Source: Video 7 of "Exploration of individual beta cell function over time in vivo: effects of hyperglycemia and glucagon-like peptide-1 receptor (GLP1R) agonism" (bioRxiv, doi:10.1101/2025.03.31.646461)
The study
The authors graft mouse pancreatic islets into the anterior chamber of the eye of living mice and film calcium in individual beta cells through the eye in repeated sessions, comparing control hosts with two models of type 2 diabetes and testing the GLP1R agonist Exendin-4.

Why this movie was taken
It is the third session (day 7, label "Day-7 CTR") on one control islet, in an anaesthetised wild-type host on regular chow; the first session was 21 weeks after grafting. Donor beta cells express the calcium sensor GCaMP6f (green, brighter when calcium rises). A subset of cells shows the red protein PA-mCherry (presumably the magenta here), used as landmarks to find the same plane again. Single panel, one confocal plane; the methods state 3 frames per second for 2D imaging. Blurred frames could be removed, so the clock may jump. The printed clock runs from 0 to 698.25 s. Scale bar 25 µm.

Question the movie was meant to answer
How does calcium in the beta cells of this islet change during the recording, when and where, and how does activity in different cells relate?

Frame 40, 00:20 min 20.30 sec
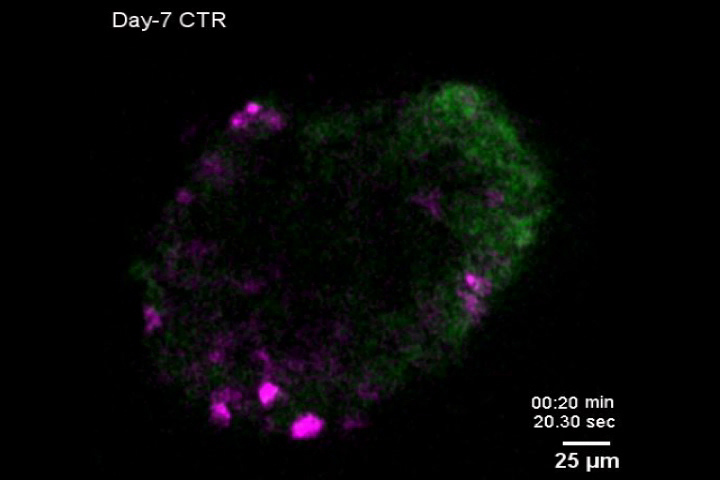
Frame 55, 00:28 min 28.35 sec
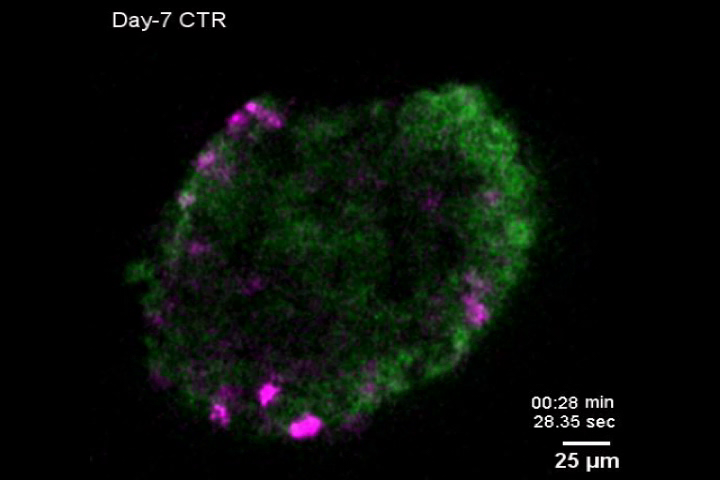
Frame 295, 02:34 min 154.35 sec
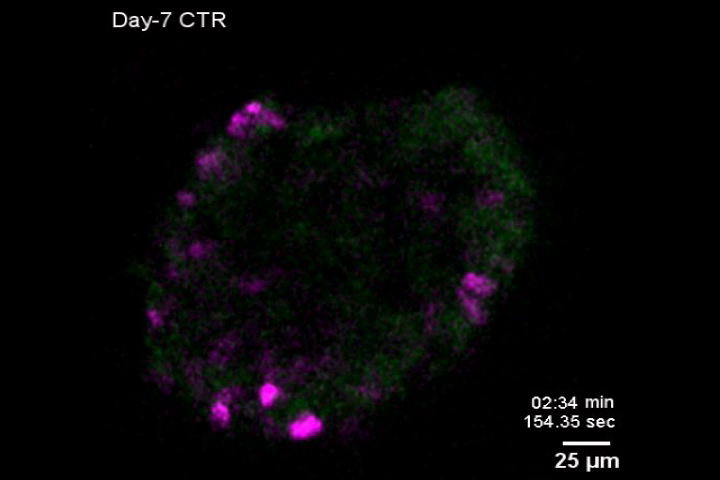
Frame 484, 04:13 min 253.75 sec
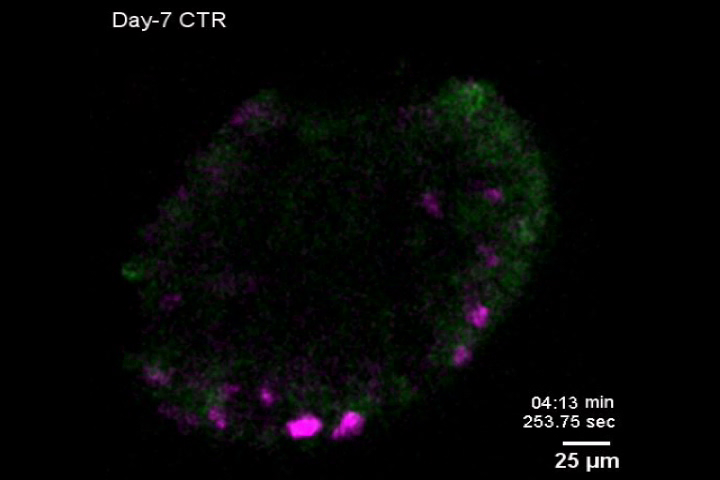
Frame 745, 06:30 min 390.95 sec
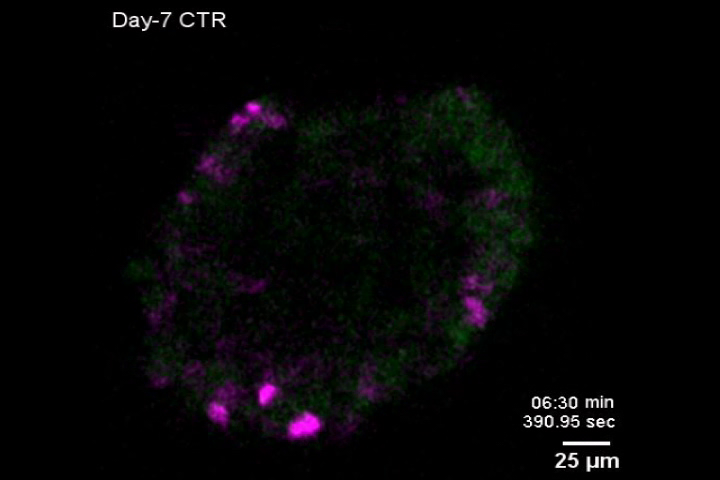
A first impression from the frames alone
Leadership comes in short runs and returns to the crescent after each missed beat. The leading region looks clustered in time. The crescent leads at about 19, 45 and 75 s, the small upper group at 99 and 126 s, and the far flank at 433 and 464 s. The first pulse after each of the two long pauses starts in the crescent (its upper end at about 183 s, most of it at about 376 s). If this holds, the leader is not redrawn at random each pulse. A slowly drifting regional excitability, such as metabolism, perfusion or recovery from recent firing, may select it, and a skipped cycle may restore a default leader. Drifting leaders are known from other islet work, but dwell in runs with a return after a pause is not explained by the background. Only two pauses exist, several pulses have unreadable order, and the plane moves.

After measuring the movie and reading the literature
Islet waves change starting place; runs are weak
In one mouse islet, successive calcium waves start at different parts of the rim, with at most a weak tendency to repeat the previous site, and the apparent return to one site after two skipped beats is no more than that site's usual frequency could give.

The decisive test, full-rate or volumetric lag maps over many skipped beats, could not be run. What follows concerns one islet and 23 pulses seen in every third frame.

The starting place of its calcium waves does move. Seven of seven leads named by the first reader agree with measured labels: crescent at 21, 46 and 75 s, upper rim at 101 and 128 s, left flank at 433 and 463 s. Leads are 1-3 s. By a strict rule, 10 of 23 pulses have no single leader, and both post-pause pulses are among them.

Runs are weakly supported. Neighbouring lag maps are more alike than shuffled ones (0.29 against -0.04, p 0.0003), but the plane shifts with breathing and focus. Corrections leave p between 0.036 and 0.12, plane-stable pulses give 0.035, and simple crescent/other labels match in 15 of 22 pairs, 11 expected, p 0.06. Plane does not by itself explain who leads. In three other drug-free sessions of this islet, none keeps clustering after correction.

The return after a missed beat is not established. The crescent beats the upper rim, left and bottom in 2 of 2 post-pause pulses on one measure, but also in 10 of 23 pulses overall. At 183 s the upper rim ties or leads on three measures, though the crescent is first in the difference image; at 377 s the crescent ties with the lower right flank. Over four sessions, 6 of 7 post-gap pulses start there against 4.3 expected, p 0.14. A pooled trend with gap length is small, found after looking, and absent in this movie. The simplest account is a region that usually wins.

In 1 of 2 pauses, the beat was not wholly missing. At 157-162 s, on schedule, the upper-rim spot that had led the previous wave brightened alone and faded, 2.5-7.7 standard deviations above plane-matched rest, with the crescent flat. The second pause shows nothing in this plane, and the two day-1 gaps have no detected failed event. That the wave failed to spread is seen in this plane only; why it failed, and what chooses the leader, are untested.

Fig 2 of the paper marks one wave per session from the same crescent and averages leader time over waves; abortive waves are described only in disease models. Switching origins, favoured subregions and similarity declining with time are already known from slices and 3D islets, and partial waves from eye grafts. What remains is an in vivo example of known behaviour and an unproven post-pause idea.

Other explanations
1. Short memory: slowly drifting excitability holds a leader for a few beats. For: raw correlation 0.29 and visible pairs and triplets. Against: weak after correction, absent in the corrected sessions of other days. About 30% that a real weak memory exists in this movie.

2. Focal-plane artefact. For: quadratic plane correction removes significance (p 0.12), and five pulses with weak or unclear order (236, 263, 493-556 s) sit in deviant planes. Against: plane distance does not predict map similarity (rho -0.02), neighbouring pulses in similar planes have opposite leaders (75 v 101 s, 408 v 433 s), and plane-stable pulses keep p 0.035. Plane correction may also remove genuine slow drift. As the cause of leader switching under 10%; as inflating the runs about 40%.

3. A skipped cycle restores a default leader. For: 2 of 2 here, 6 of 7 pooled, graded trend. Against: expected 4.3 of 7, p 0.14; 183 s is tied or reversed on three measures; 377 s shared with the lower right flank; the 166 s day-0 gap pulse is not crescent-led. About 10%.

4. Out-of-plane origin: a wave from depth reaches the plane at different rim points. Cannot be excluded in 2D; compatible with the main explanation; about 30% as a contributor.

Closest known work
Nearest: PMC10027448 (opened at passages). Mouse slices: subregions initiate a large part of waves, their course changes with time, similarity between waves declines with temporal distance, initiators are less stable than hubs. Same: favoured region and gradual change, which already covers dwell in runs. Left as new: only the same pattern pulse by pulse in a living host, and an untested post-pause idea.

PMC11820133 (opened at passages). Isolated islets in 3D: peripheral early-phase cells, about 60% retained between oscillations, wave axis shifts in 57% of islets, called stochastic; glucokinase activation reinforces the early region. Differs: not in vivo, no gap test in the passages read.

PMC8397709 (opened at passages). Eye-grafted islets: local oscillations and partial waves classified. Same: failed spread in vivo. Differs: no link to leader history in the passages read.

PMC5743929 (opened at passages). Model and slices: dynamic excitable regions launch waves of varied size.

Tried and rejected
Interval predicts crescent lead in this movie: rho 0.20, p 0.38. Plane distance predicts map similarity: rho -0.02. Local event in the second pause: none in this plane. Scan for failed local events: one in this movie, five detections on day 0 (some close before full pulses and one, at 254 s, a tail of a pulse or uncertain), none on day 1 or day 8 PBS, so a failed event before each gap is not general: the two day-1 gaps have none. One day-0 onset at 430 s, during a long plateau, was dropped from the clustering and gap tests. Exendin-4 timing had missing onsets and is less reliable. Not run: full-rate timing; 3D video 17.

